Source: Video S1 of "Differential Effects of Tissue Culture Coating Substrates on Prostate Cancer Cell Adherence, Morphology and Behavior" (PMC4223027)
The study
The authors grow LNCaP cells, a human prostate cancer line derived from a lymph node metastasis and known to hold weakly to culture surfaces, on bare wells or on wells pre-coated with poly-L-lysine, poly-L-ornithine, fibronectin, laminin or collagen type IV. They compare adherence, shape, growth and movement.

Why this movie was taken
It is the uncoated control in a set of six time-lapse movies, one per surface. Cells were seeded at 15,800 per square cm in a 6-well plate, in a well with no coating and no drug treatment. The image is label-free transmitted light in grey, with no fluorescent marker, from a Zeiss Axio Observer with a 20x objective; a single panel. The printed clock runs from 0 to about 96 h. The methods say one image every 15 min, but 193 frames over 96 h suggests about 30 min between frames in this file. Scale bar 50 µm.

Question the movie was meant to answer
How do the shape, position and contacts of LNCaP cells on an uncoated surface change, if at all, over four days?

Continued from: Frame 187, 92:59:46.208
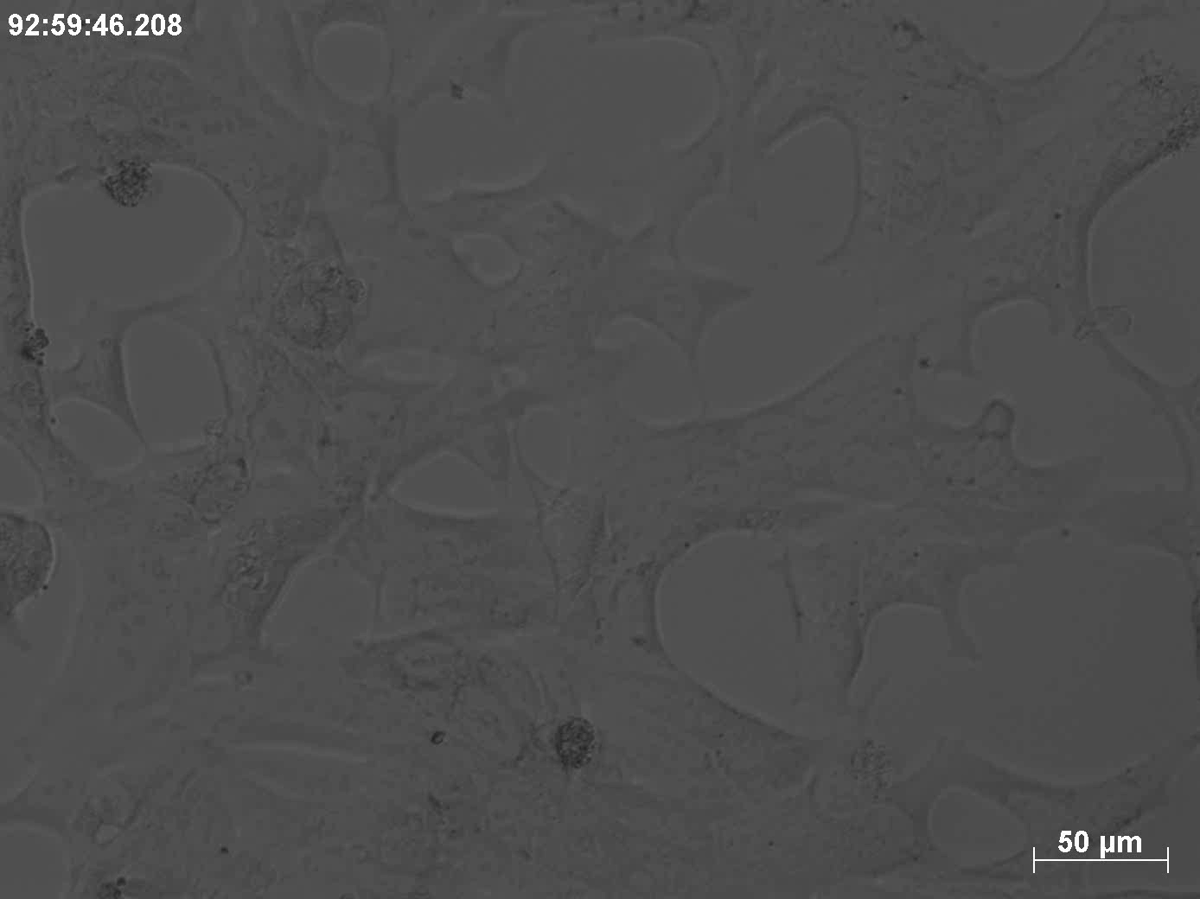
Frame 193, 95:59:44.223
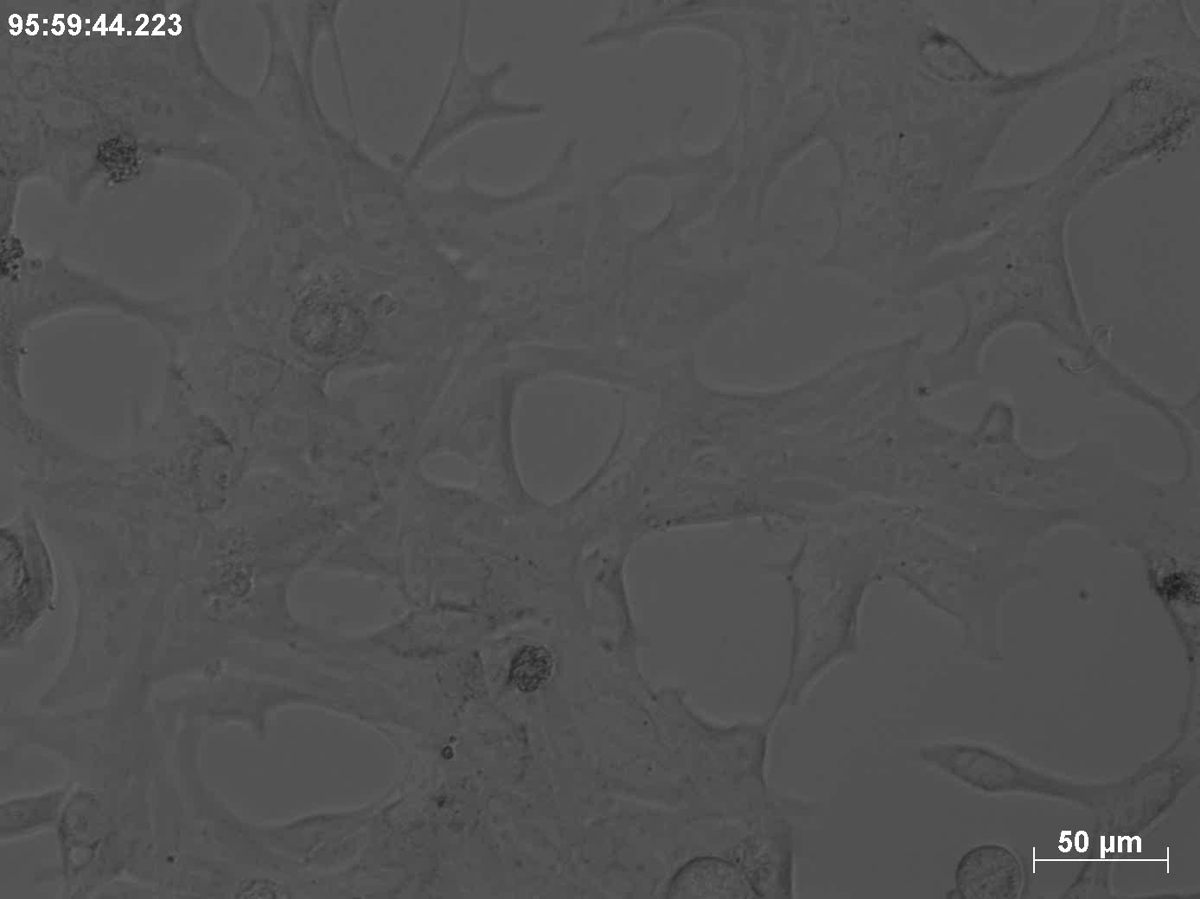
The LNCaP cells end the four days still dividing and rearranging within a sheet that keeps opening gaps. A spread cell near the old join rounds to about 24 µm by 93.5 h, becomes two 16 µm spheres by 94 h and has flattened by 94.5 h. Here both daughters are clear, so quick respreading can hide divisions at this sampling. An opening beside them then enlarges to about 45 µm; mitotic detachment may have released local tension.

Openings change fastest between 94 and 94.5 h. In the lower-left sheet, a thin slit already present at 93 h gapes into an opening more than 60 µm long, and the band below the right-hand opening thins to strands, then breaks by 95 h while a cell beside it rounds. On the left the change runs the other way: cells spread across one of the partitioned compartments and close it by 94.5 h. Upper-centre cells draw back into star shapes, consistent with contraction outpacing substrate grip. The granular ball still rides along undivided, by 30–40 µm.

Overall, round, loosely attached cells became a spread, connected but unstable sheet on bare plastic.

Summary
LNCaP cells on this bare surface balanced substrate grip, neighbour adhesion and contractility, probably through integrins, E-cadherin and actomyosin, none of which is visible here. They began as smooth spheres, many already touching (0 h). Processes appeared from about 3 h, and many cells were spindle- or star-shaped by 9 h. By 16.5–17.5 h most had joined a network around open gaps, while links were repeatedly made and lost. The network gathered into broad nodes by 28–34 h. Narrow bridges between the two main nodes formed and failed three times (28.5–45 h). Spreading sheets joined the nodes by about 53 h; a slit opened in that seam at 56.5 h, but it never parted completely. Cells rounded, became two and flattened again from early on until about 94 h, usually still touching neighbours, and several rounding cells broke a link or sat beside a new opening. By 70 h a thin sheet with rounded openings covered much of the field. It kept remodelling, with new openings at 90.5–94.5 h, and ended connected but unstable.

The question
Shape, position and contacts all changed strongly. Spheres (0 h) became spindles and stars (9–17.5 h), then flat cells in nodes (34 h) and a perforated sheet (70–96 h). Cell-free area fell from roughly 70% of the field to about 20% by 84 h. Cells moved tens of micrometres, and pairs, chains and bridges were lost and replaced, while overall connection grew. A few cells stayed round or compact. The movie answers this clearly for the overall course, but only partly for single cells: faint late borders, falling contrast and cells leaving the field prevent complete tracking. Proliferation probably contributes to late cover, but was not counted. One untreated field cannot show how coatings compare, nor what the cells bind to.

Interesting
1. Broad contacts lasted where narrow bridges failed after one to about five hours. The last bridge was a single cell and went when that cell rounded to divide at 44.5 h; a broad front can lose one cell and stay joined. Larger junctions may also mature and share load. Moderately confident in the pattern, not the cause. Test: image E-cadherin and actin live, with E-cadherin blocking or calcium removal, and compare bridges with division arrested.

2. Links broke or openings grew beside rounding cells (44.5, 49.5, 83, 90.5 and 94 h). Tension may exceed weak adhesion, with mitotic detachment as a trigger. The cases are clear, but they were not scored against chance, many divisions left contacts intact, and half-hour sampling cannot always order tear and rounding. Test: traction imaging, laser cuts or mild myosin inhibition, and openings scored near and away from divisions on bare and coated wells.

3. A compact granular ball can be followed from 17 h to 96 h, carried with the sheet in steps of at most 17 µm per half hour and never dividing. It came from a dense cell that had rounded and stretched out again at 13.5–16.5 h. It may be a dead or arrested cell carried passively. Fairly confident it is carried, unsure of its state. Test: caspase and membrane-integrity dyes and a DNA stain.

